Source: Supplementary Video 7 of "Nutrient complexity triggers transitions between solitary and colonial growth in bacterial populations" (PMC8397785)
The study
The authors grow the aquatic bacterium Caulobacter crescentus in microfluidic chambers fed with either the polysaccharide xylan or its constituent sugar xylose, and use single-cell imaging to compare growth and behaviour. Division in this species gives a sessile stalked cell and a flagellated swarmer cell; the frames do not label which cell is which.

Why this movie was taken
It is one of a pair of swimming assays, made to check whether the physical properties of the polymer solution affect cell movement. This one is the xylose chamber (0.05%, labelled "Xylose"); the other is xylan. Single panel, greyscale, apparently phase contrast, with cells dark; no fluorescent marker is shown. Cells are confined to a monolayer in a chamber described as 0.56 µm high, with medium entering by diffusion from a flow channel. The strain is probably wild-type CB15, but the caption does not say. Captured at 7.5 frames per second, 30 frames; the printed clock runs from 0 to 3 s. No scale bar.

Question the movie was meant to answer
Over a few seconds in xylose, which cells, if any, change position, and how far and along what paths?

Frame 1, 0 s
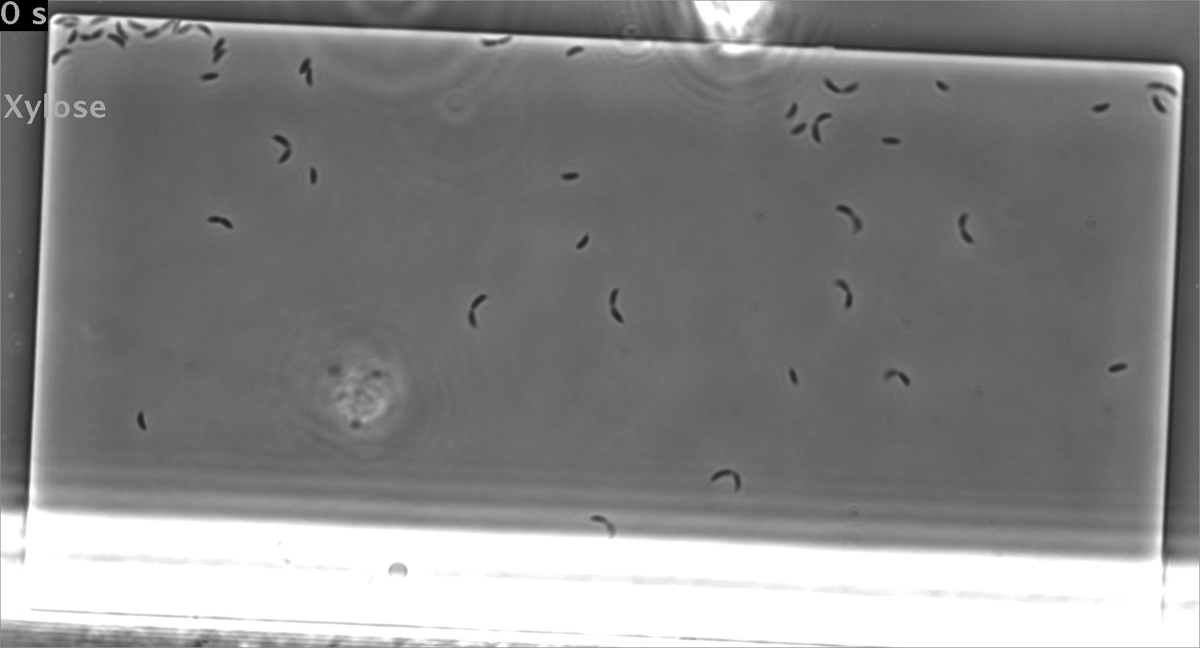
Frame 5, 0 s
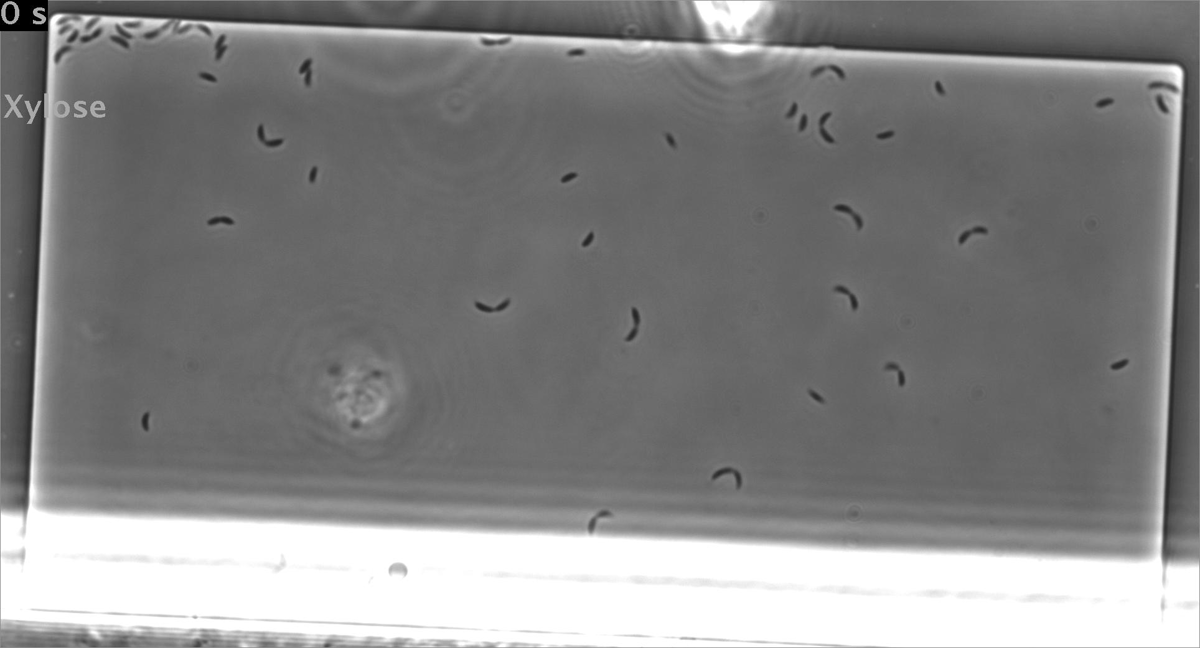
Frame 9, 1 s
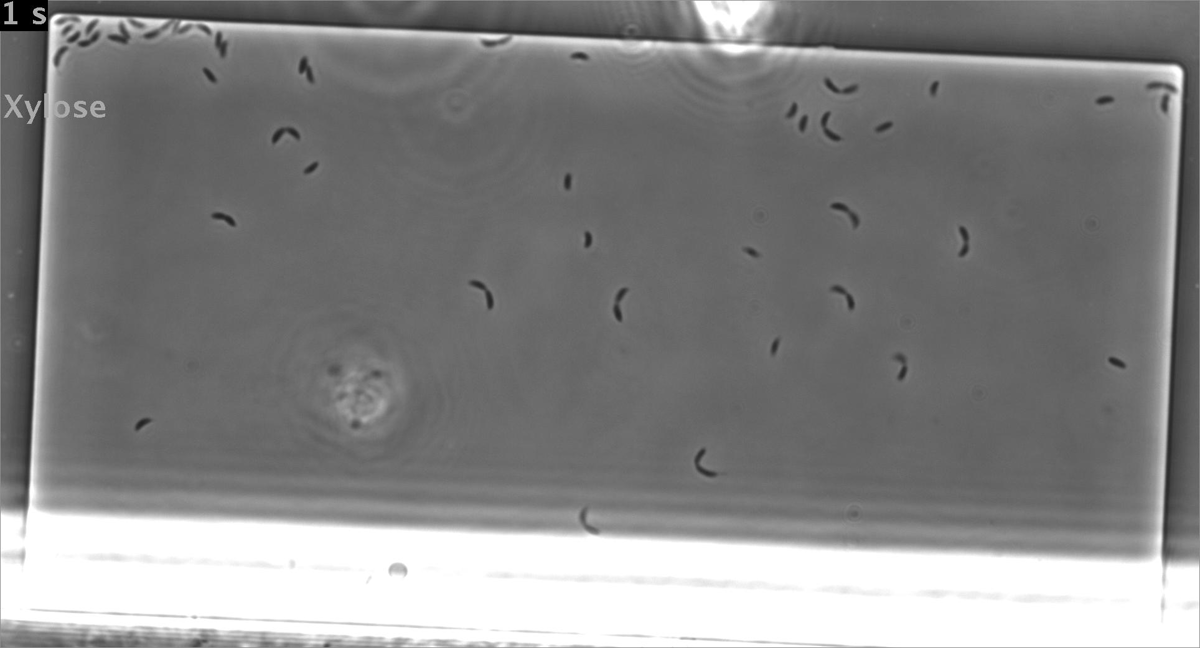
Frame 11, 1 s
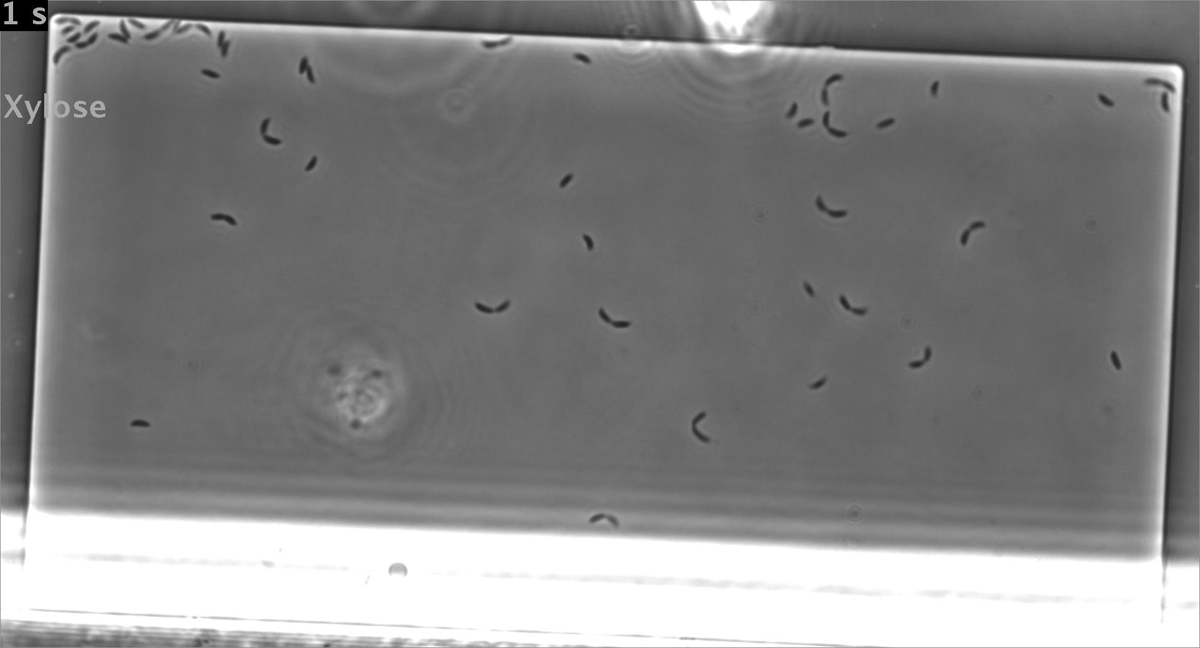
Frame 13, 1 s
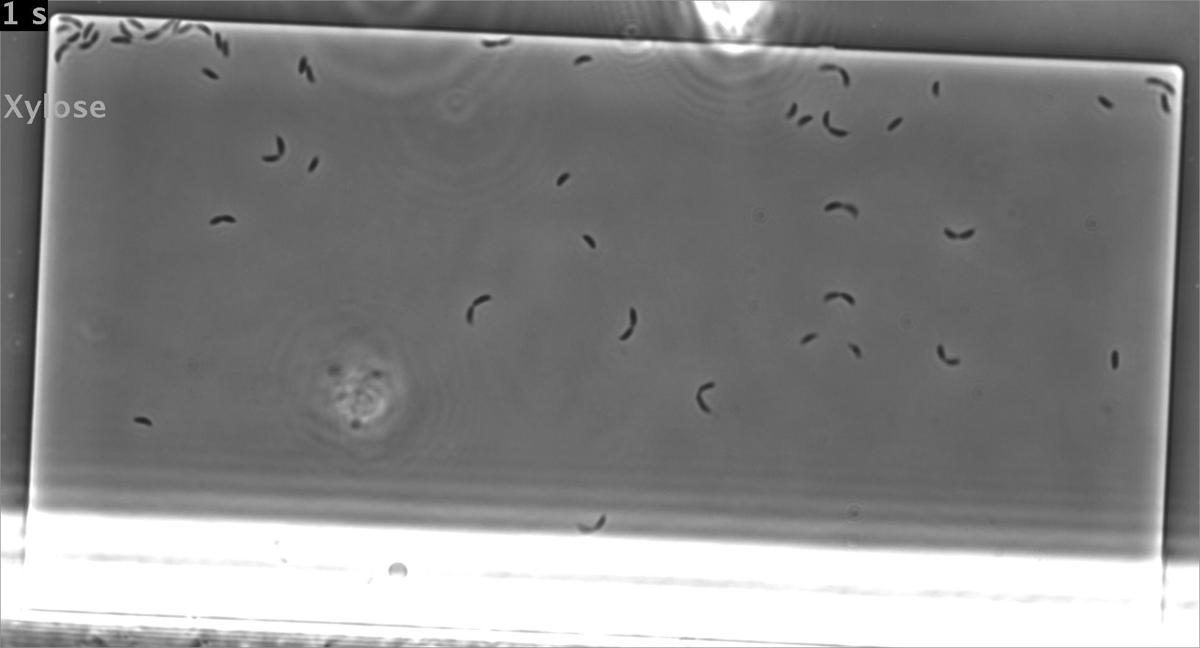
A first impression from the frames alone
One pinched cell shows two discrete circling modes: rate halves, orbit radius doubles, and the body turns relative to its path. Seen, as approximate readings from the close-ups: in frames 1-10 the body turns clockwise about 100° per frame and its centre makes an orbit of about 0.8 µm radius. After an apparent back-step at frames 10-11 it turns only about 45° per frame, still clockwise, on an orbit of about 1.6 µm radius repeated twice with a period near 8 frames. By frames 28-30 it is turning more than 90° per frame again. Centre speed comes out near 10 µm/s in both modes. The body also sits differently on its orbit: in the fast mode the convex side tends to lead, and in the slow mode it faces the orbit centre, so the cell travels roughly along its long axis. Established: the new flagellum of a predivisional cell can turn before separation, and Caulobacter motors switch direction. Inference: these may be two thrust states (push/pull or a changed flagellar angle) with similar propulsion and different turning. The notes recorded the back-step and later speed-up separately, without linking them as a mode change. The return to fast spinning coincides with swimmer contact, but the earlier contact at frames 15-17 did not restore it, so contact alone may not be the cause.

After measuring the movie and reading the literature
Dividing Caulobacter switch between spinning and pole-first travel
A bent, nearly divided Caulobacter cell in a very shallow chamber spins tightly with its bulging side leading, then abruptly travels end-first on a circle twice as wide while turning the same way, and 6 of 18 tracked bent cells make such a switch, most simply because the flagellum changes between pushing and pulling.

What could not be tested comes first: no flagellum is labelled, no motor-locked mutant was filmed, the blur test for aliasing was inconclusive, and the figure showing this assay, Supplementary Fig. 9, could be read only through its legend. Cause is therefore inferred.

What is seen is clear. In frames 1-10 the pinched cell turns clockwise 100±12° per frame on a 0.8 µm orbit, convex side leading. At frames 10-11 it counter-turns by 54° and then travels pole-first on a 1.6 µm orbit, clockwise at 45±10° per frame. In the last three steps it spins at 101-121° again. Speed stays near 10 µm/s.

The first reader's two rates are not a general rule. Rate alone barely separates in this cell (76 against 65°), other cells circle at median rates from 27 to 97° per frame, and cell E slows and recovers without changing travel direction. What switches is direction of travel relative to the body. Even that is two-state only within switching cells, because cell D circles steadily at an intermediate angle.

Under one fixed rule, after removing two false positives, 6 of 18 bent cells switch: 3 of 7 in xylose and 3 of 11 in xylan.

Push/pull reversal is the best reading, about 70%. The paler pole predicts circling handedness in 14 of 14 testable cells, and pole-first travel goes toward that pole in the five switching cells where it can be told. All six switching cells enter pole-first travel with a counter-turn, and cell H trails a stalk-like thread. Against it, the target's small sideways drift has the wrong sign, the pale arm depends partly on motion, and A and B resume their old turning sense, where simple rigid reversal predicts the opposite. Hook bending, wall torque or flagellar wrapping remain open. Aliasing is unlikely from E's smooth slowing and the speeds required. Contact was absent at the first switches of A, B and H, but cannot be excluded at A's last or H's second.

The paper measured only swarmer speeds. The nearest work that I opened saw bead-carrying predivisional Caulobacter push and pull, and in a trap gyrate in a preferred direction regardless. What remains new is modest: in free bent cells the same switch leaves 2 of 6 circling in the old sense and 3 of 6 running nearly straight. This is a new case of a known kind.

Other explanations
1. Hook/flagellar angle change or wrapping without motor reversal: about 15%. It could explain A and B keeping their turning sense; less naturally the 6 of 6 counter-turns. Needs a labelled flagellum and fast filming, not possible here.
2. Temporary anchoring or drag near one pole: about 8%. For: in A's fast mode the rotation centre lies in the non-pale arm. Against: orbit centres drift, and off-axis push predicts the same geometry.
3. Sampling alias (100° really -260°): about 4%. Against: E slows smoothly -92, -70, -38, -38, -50, -87; under alias A's slow mode would need 73 µm/s and H's push about three times its observed straight-run speed. The direct blur test was inconclusive: no visible streak in moving cells (17.8 vs 19.0 px), fitted blur 0-21°.
4. Swimmer contact: about 3% as a general cause. The nearest objects were 88-105 px (A, first switch), 39-49 px (B) and 119-129 px (H, first switch) away, and contact at frames 15-17 did not change A. Against this rejection: A's last switch coincides with the swimmer at 42 then 22 px, and H's second with an object at 35-38 px near frames 21-22; contact distances were not measured in xylan.
5. Tracking error or drift: under 2% for A. Frame differences are uniform apart from the scale bar drawn on frame 6.

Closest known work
PMC9568603 (opened), the nearest: predivisional Caulobacter carrying a bead push at 12.8 and pull at 17.7 µm/s, for about 2.2 and 1.2 s, and in a trap keep a preferred gyration direction not sensitive to push or pull. Same: switching before separation, similar speeds, turning sense that can survive a switch. Different: bead-loaded or trapped; left as new are free bent cells in a thin layer and the body-frame account.
PMC7568532 (opened): rosettes driven by flagellated predivisional members; circulation sense reveals motor state. Different: large aggregates; A and B keep their sense.
PMC4302598 (opened): CB15 swarmers go forward and backward at about equal speed. Different: swarmers.
PMC5711944 (abstract only): push, pull and coiling in Pseudomonas putida.
PMC4640873 (abstract only): two-state polar motor in Vibrio alginolyticus.

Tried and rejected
Two discrete turning rates as a general rule: rejected. Two discrete travel angles across all cells: also not shown, since D circles steadily at about -48°, between A's clusters; two states hold only within switching cells. Blur as an alias test and as cause of the paler arm: undecided; the arm may be tilted or out of focus. Contact as a general trigger: not supported. My earlier tallies of 7 of 7, 10 of 10 and at least 5 of 11 were loose and are replaced by a check. Cell G, xylan 3, early xylan 4 and xylan 10 suffer identity jumps or too few steps. No flagellar label, no motor mutants, and 4 s of film: mechanism and switching rate cannot be tested here.

